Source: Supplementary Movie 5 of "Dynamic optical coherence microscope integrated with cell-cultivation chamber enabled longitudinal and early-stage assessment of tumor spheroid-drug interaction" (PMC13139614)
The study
The authors place a small culture chamber (37 °C, 5% CO2) under a label-free dynamic optical coherence tomography microscope and film human breast cancer (MCF-7) spheroids with or without anti-cancer drugs (doxorubicin, tamoxifen or paclitaxel).

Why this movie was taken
It shows a non-treated spheroid, apparently the control for the tamoxifen series. The spheroid was grown for five days, then moved to a flat-bottom well and imaged every 4 h for 100 h; the clock is printed in the frames. Each frame is a cut-away 3D rendering of the same spheroid, re-centred by software. Left panel: LIV, the size of the signal fluctuations over time. Right panel: OCDS, how fast the signal decorrelates. Both report motion inside the tissue without dyes: green is high, red is low; in earlier work low values matched dead-cell staining. The field scanned is 1 x 1 mm; no scale bar. Material outside the spheroid may include the well bottom, medium or floating debris.

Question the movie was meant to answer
How do the size, shape and internal activity pattern of an untreated spheroid behave during the imaging period?

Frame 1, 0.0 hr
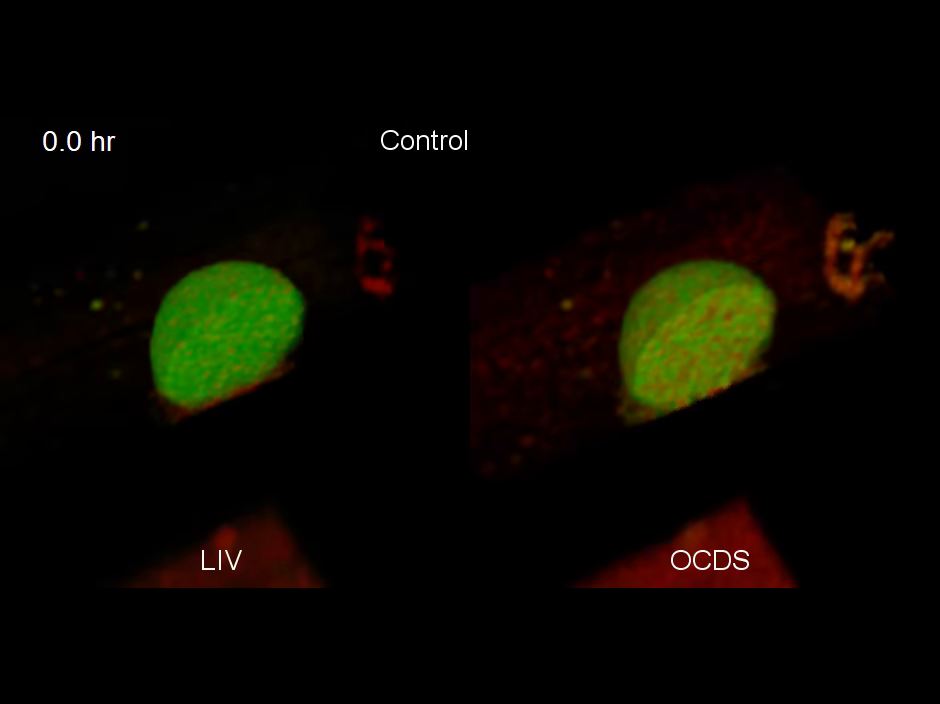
The system is a ball of MCF-7 cells, an estrogen-receptor-positive breast cancer line, whose cells hold together largely through E-cadherin junctions. With no blood supply, the spheroid depends on diffusion: oxygen and nutrients enter from the medium and waste leaves the same way. In other spheroids, growth lengthens that path until inner cells slow down or die while outer cells keep dividing. In living cells, ATP-driven traffic of vesicles and mitochondria, along with cytoskeletal movement, probably supplies most of the scattering fluctuations measured here. LIV reports how large those fluctuations are and OCDS how quickly the signal decorrelates, so the two need not agree. Without drug, the next 100 h test whether growth, crowding and limited supply alone reshape the spheroid and its activity.

At the start, the spheroid is compact, smooth and rounded, as expected of well-joined cells. LIV is high across almost the whole cut face, so the interior appears active and shows no consolidated dead core. OCDS is more mixed, with slow patches scattered among fast ones; these probably reflect local differences in intracellular motion and do not by themselves mark dead cells. The thin low-activity fringe at the base could be shed or dying cells, or the well bottom.

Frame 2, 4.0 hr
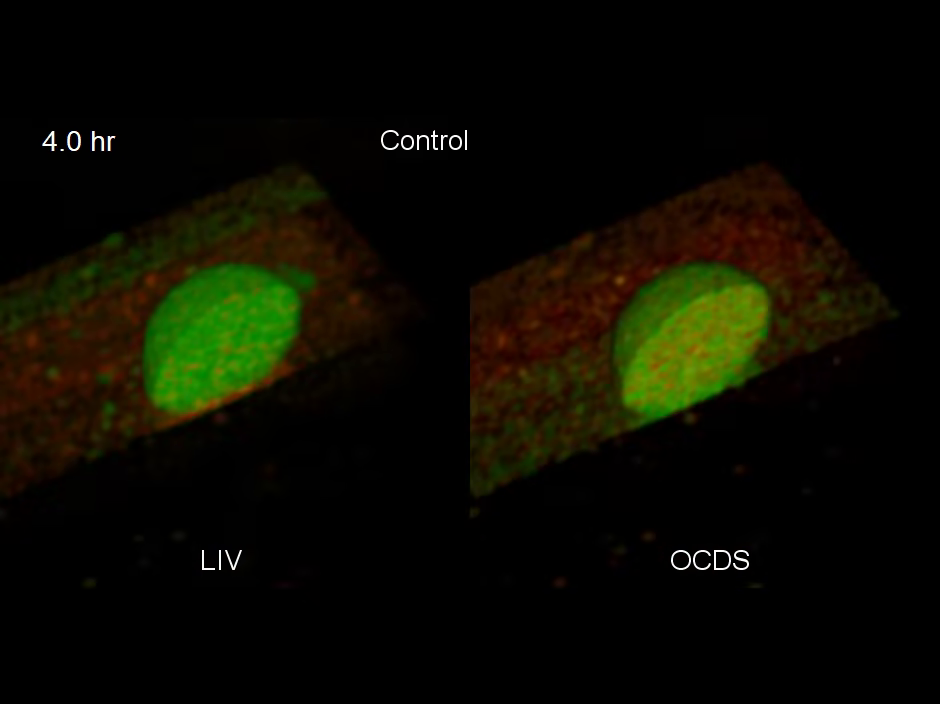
The spheroid holds its rounded outline and high activity over these 4 h, so it seems to have tolerated the first hours in the chamber. Its width is unchanged; the cut face looks about 5% longer, which a slightly shifted cut could explain. Little growth would be expected, since MCF-7 cells commonly take a day or more to double. LIV remains high over most of the cut face, with somewhat more intermediate patches in its lower part. OCDS is still a mosaic of fast and slow spots, with no slow core. The patchiness probably reflects neighbouring cells whose organelles and cytoskeleton move differently; one interval cannot show whether inner cells are starting to slow.

A broad sheet around the base, only faintly visible in OCDS at 0 h, now shows strongly in both signals. It is too wide and flat, and brightened too abruptly, to be cells spreading out in 4 h; it is more likely the well floor displayed more strongly, so its mixed signal should not be read as cell activity. This makes the well floor the likelier source of the earlier basal fringe, though shed cells could still contribute.

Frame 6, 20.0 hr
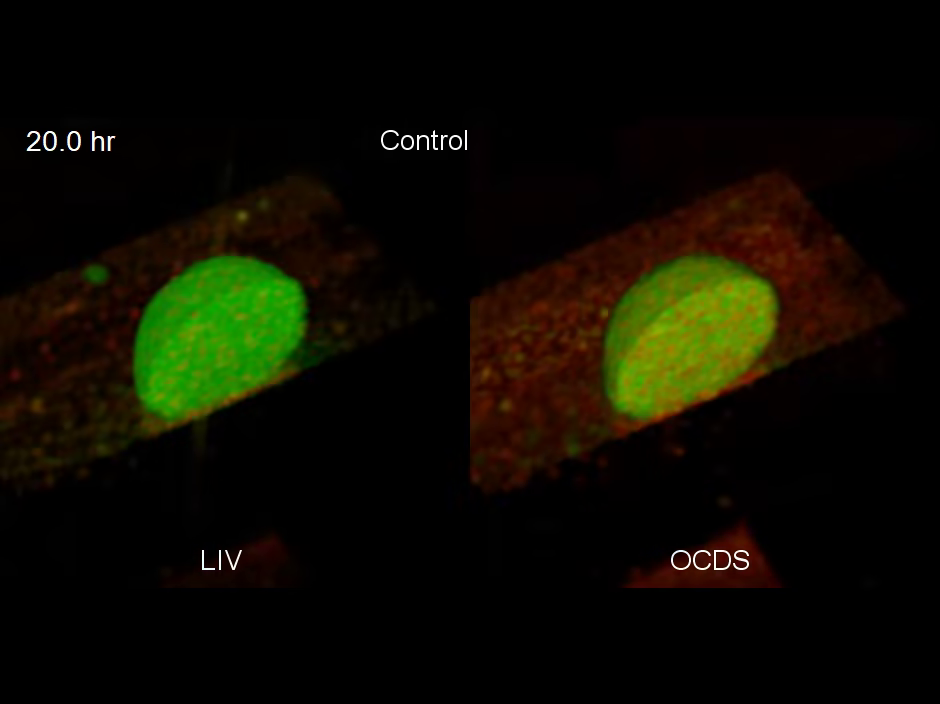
The spheroid is now growing slowly while staying compact and active. Over these 16 h it widens by about a tenth, mostly after 8 h, and keeps its smooth, domed outline. If it enlarges equally in all directions, its volume has risen by roughly a third, which would be one doubling in about 40 h, a plausible pace for MCF-7 cells. Division is therefore the likeliest cause, though cell swelling or slight loosening could add to it. The intact edge suggests that junctions still hold the new cells in the mass.

The added bulk has not yet produced a starved centre. LIV stays high through the cut face, with only scattered intermediate spots, and OCDS remains a fine mosaic with no slow core. Diffusion thus appears still to support the inner cells, though neither signal measures oxygen directly.

The surrounding sheet fades and returns between time points, supporting its reading as well floor. A small high-LIV body nearby persists, possibly a detached cell cluster.

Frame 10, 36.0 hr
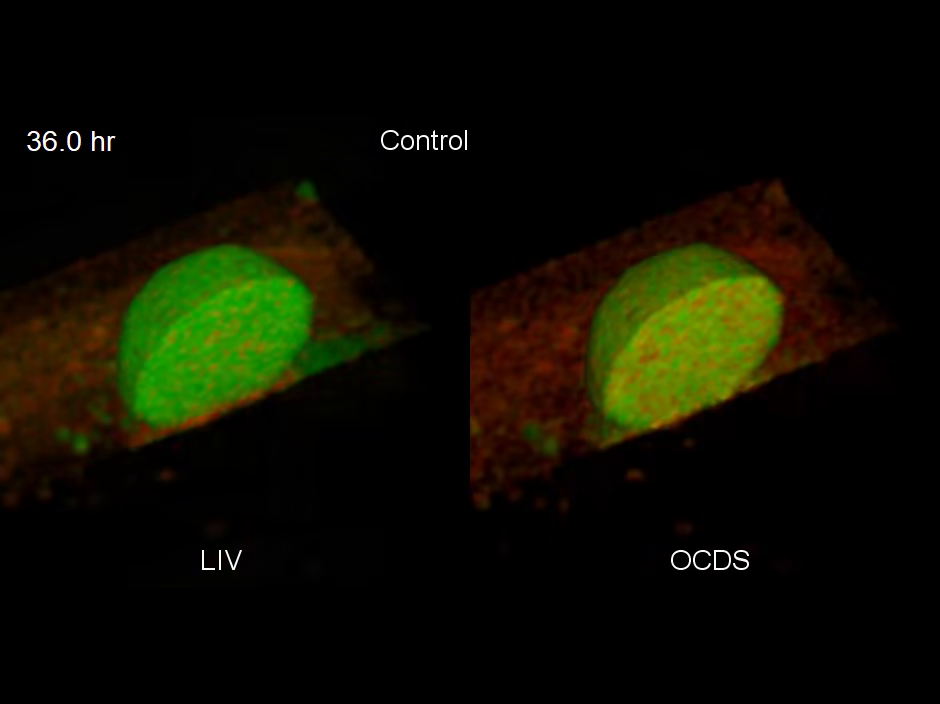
The spheroid keeps growing, in small steps over the 16 h rather than in one jump. It enlarges by about another 8-10%; if it does so equally in all directions, that is roughly 30% more volume, a pace similar to before. Cell division remains the likeliest source, and the smooth, unbroken edge suggests that the added cells stay joined to the mass.

The interior is becoming slightly more uneven. From 24 h onward, low-LIV specks are somewhat more numerous in the cut face, many in its middle, and OCDS shows slow patches there too, while the outer surface stays mostly high-LIV. Inner cells may be slowing as diffusion paths lengthen, but the specks remain scattered among active tissue and form no dead core.

The nearby high-LIV body lasts to 32 h but is not seen at 36 h, while small high-LIV bodies recur by the base. They could be loose cells or clusters, or drifting debris.

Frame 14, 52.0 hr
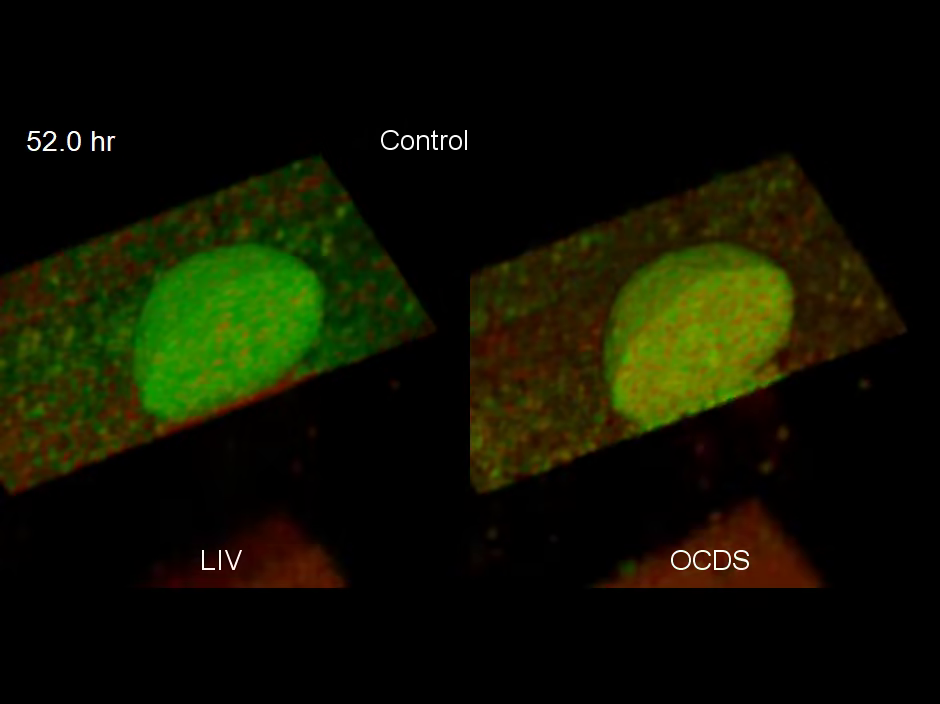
The spheroid's growth appears to stall. It is only about 2% larger than 16 h ago, although a two-day doubling would have added about 8%. Most of the shortfall comes from one step: growth of about 3% to 44 h, then an apparent loss of 3-4% by 48 h, then a partial recovery by 52 h. Crowding could slow division, and cell loss or tighter packing could offset it. But a real loss of a tenth of the volume in 4 h should roughen or break the edge, and the dome stays smooth and unbroken.

The drop coincides with an abrupt change in the surroundings: between 44 and 48 h the sheet turns from mostly low to mixed LIV across its whole extent. Such a uniform switch suggests changed imaging or rendering rather than cells spreading out, and the same change could account for the apparent shrinkage. The pause is therefore uncertain.

Inside, LIV remains high through most of the cut face, with low specks scattered through its middle and lower part, and OCDS keeps its fine mosaic. The specks have not merged, so no dead core is visible.

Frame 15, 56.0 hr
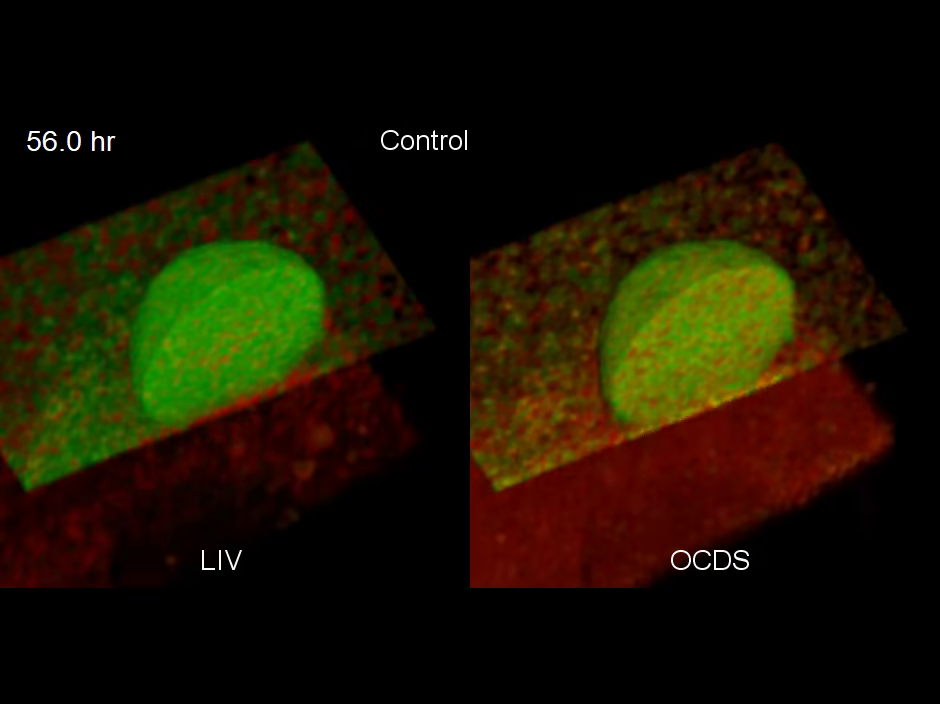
The spheroid remains compact and active, and it is about 2-4% larger over these 4 h in both signals. Together with the recovery from 48 to 52 h, this hints that growth is continuing. Even a two-day doubling would add only about 2%, however, so one interval cannot show whether division accounts for it. The smooth, unbroken dome suggests that the cells remain well joined and are not being shed in large numbers.

LIV stays high across the cut face, with low specks still scattered through the middle, while OCDS keeps a fine mosaic of fast and slow spots. The slow spots do not gather into a core, so the inner cells probably still get enough oxygen and nutrients to power intracellular movement.

The broad low-LIV, slow-OCDS layer now beneath the spheroid was partly visible farther below at 52 h. Its abrupt shift and extent beyond the spheroid point to the well bottom or a rendering effect, not to newly dying cells.

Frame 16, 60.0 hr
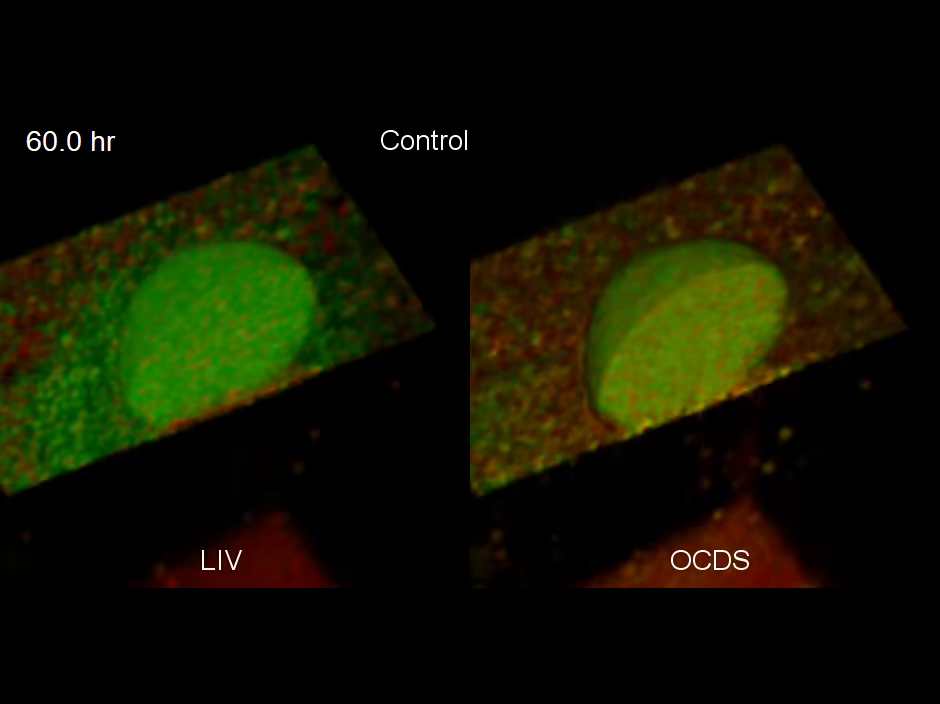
The spheroid is still enlarging slowly. Its cut face is about 2% longer than at 56 h and about 4% longer than at 52 h, close to what a two-day doubling would add in 8 h, though each step lies near the scatter. Ongoing division is the simplest explanation, and the smooth, unbroken dome suggests that the cells stay well joined.

The inner cells show no sign of failing. LIV stays high across the cut face, with low specks scattered rather than merging, and the OCDS mosaic looks more even, with fewer distinct slow spots. This could mean more uniform intracellular motion, but the surroundings also change at the same time, so a shift in signal quality or rendering is as likely.

The broad slow layer beneath the spheroid has almost gone, leaving only a distant corner, while the tissue above is unchanged; this strengthens the view that it was never dying cells. The few small bodies below could be loose cells or debris.

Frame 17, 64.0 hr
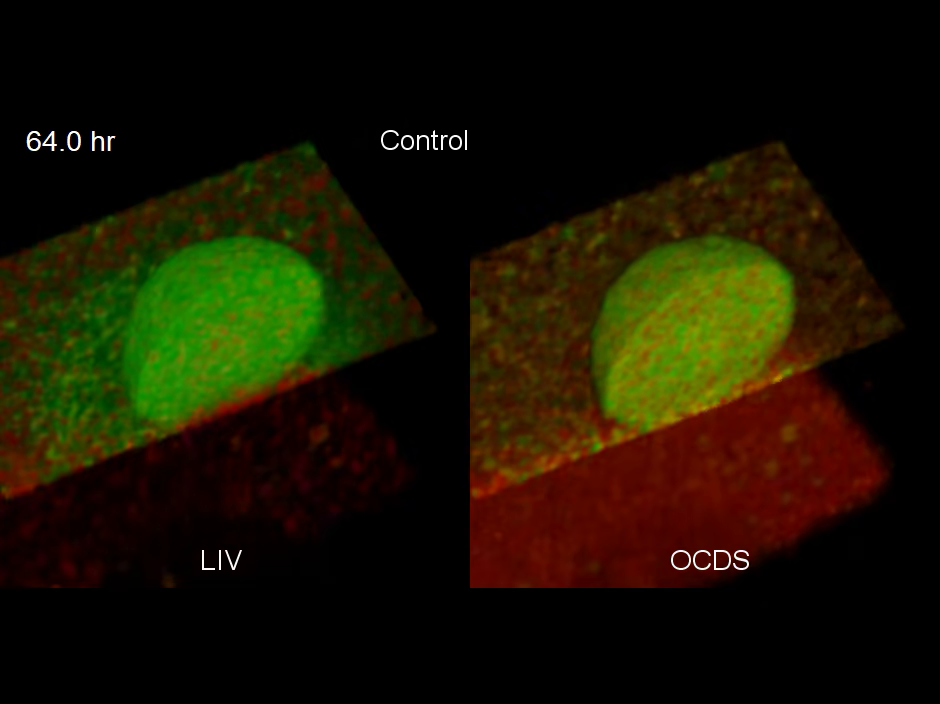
The spheroid stays compact and active and gains another 1-3% in OCDS. One such step is within the scatter, but the cut face is now about 6% longer than at 52 h, matching a two-day doubling over 12 h, so growth has probably resumed or never stopped. The dome remains smooth and unbroken, consistent with cells that are still firmly joined.

The inner cells still show varied but vigorous motion. OCDS is again a sharp mosaic, with fast patches running through the middle of the cut face and slow spots between them, the opposite of a failing core. LIV stays high, with scattered lower specks. Because the mosaic has returned within 4 h, the evenness at 60 h was probably a passing change in signal or rendering rather than a lasting shift in cell behaviour.

The broad slow layer beneath has returned just as abruptly, again arguing against dying tissue. Two of the small bodies below keep their positions relative to the spheroid, so they are probably settled or attached cells or debris, not freely drifting.

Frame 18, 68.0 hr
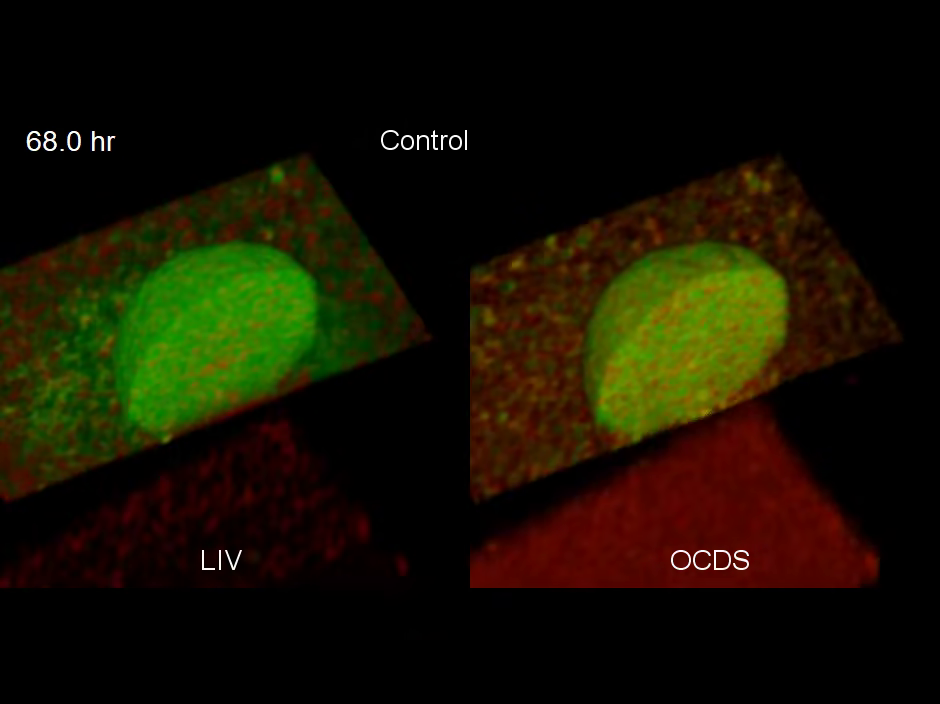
The spheroid continues its slow growth. The change in this 4 h is only 1-2%, but over the 16 h since 52 h the cut face has lengthened by about 8% in both signals, just what a two-day doubling would add. Small steps that look flat singly add up to a pace only a little slower than at the start, so crowding has not halted division. The dome is still smooth and unbroken, so the cells appear well joined.

The inner cells remain mostly active. Low-LIV specks form a loose cluster below the middle of the cut face, the largest so far, but OCDS shows no matching slow patch; its mosaic is only somewhat finer than at 64 h. A few inner cells may be slowing, though one time point cannot separate this from flicker.

The low-LIV fringe under the cut face has thinned, and a dark gap now separates the slow layer from the spheroid, so that layer is not part of the tissue. The small bodies seen there at 64 h are no longer visible, which weakens my view that they were settled or attached; they may have drifted away or be hidden as the layer shifted.

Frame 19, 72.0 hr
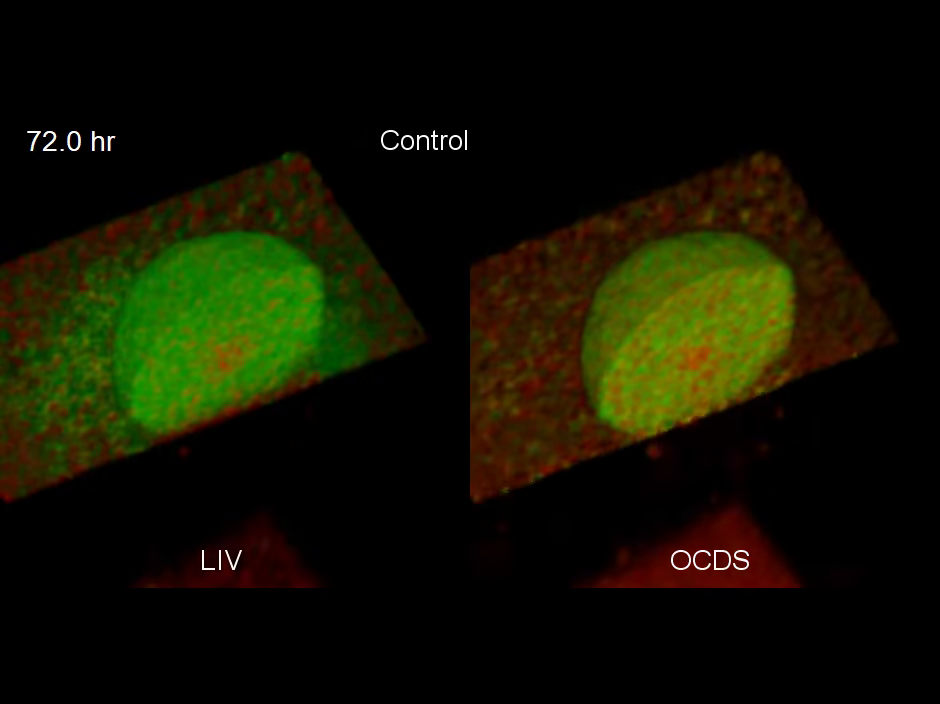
Cells in the middle of the spheroid may be starting to slow. Close to the loose low-LIV cluster of 68 h, slow spots now gather into one compact patch near the centre of the cut face. It is low in both signals, about a sixth of the spheroid's width in OCDS and somewhat wider in LIV. Central cells lie farthest from the medium, so limited oxygen and nutrients could be reducing their ATP-driven motion, and some may be dying. The surrounding tissue stays active. A shifted cut plane could also expose a patch that was already there, and both signals come from the same scans, so the patch must persist to count as a core.

The spheroid also enlarges by about 3-5% in both signals, with its dome still smooth. Division at a two-day doubling would add only about 2% in 4 h, so swelling or a rendering difference may contribute, but the gain continues the slow enlargement seen since 52 h. Growth lengthens the diffusion path to the centre just as the patch appears.

Small low-activity bodies are again visible below, so some may simply have been hidden at 68 h.

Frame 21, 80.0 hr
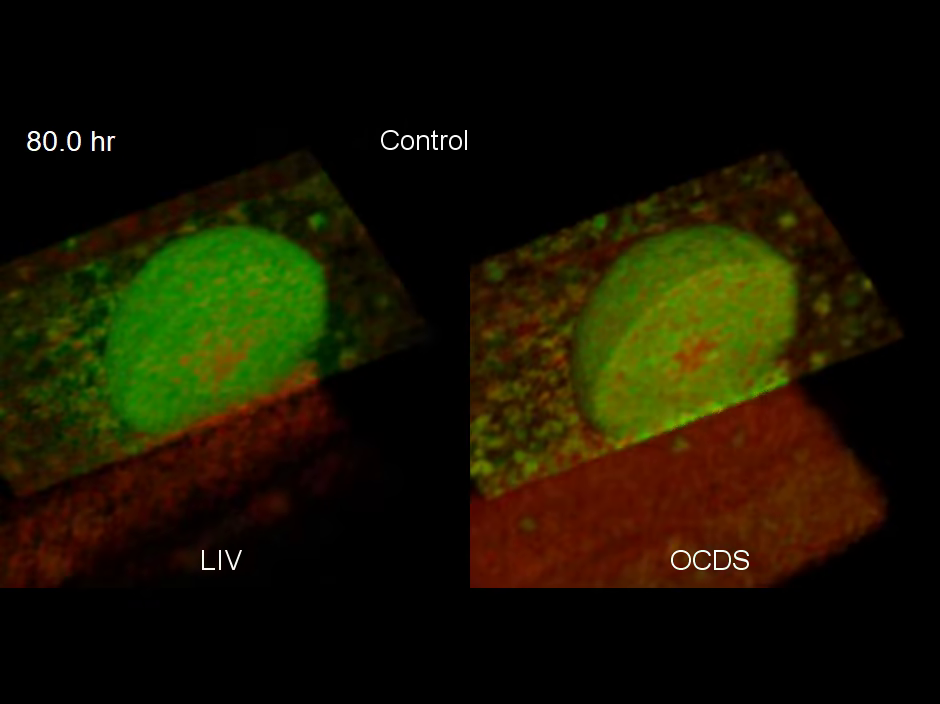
Cells near the centre of the spheroid now appear to be slowing persistently. The patch seen at 72 h stays in the same place at 76 h, clear in LIV but weaker in OCDS, and at 80 h stands out in both. Three time points make a chance cut plane or flicker less likely. LIV falls over a wider, looser area than OCDS. Oxygen and nutrient shortage is the likely cause, but low motion could mean quiescent or dying cells, and nothing here tells which. The surrounding tissue stays active.

The spheroid also enlarges in both signals, by about 6% in length over 8 h and mostly between 76 and 80 h, with its dome intact. Two-day doubling would add only about 4%, so swelling or rendering may contribute, but the trend of slow growth continues. A larger mass lengthens diffusion paths to the centre.

More small bodies appear around the base, perhaps shed cells or debris. The basal edge is low in LIV but fast in OCDS, so it should not be read as dying tissue.

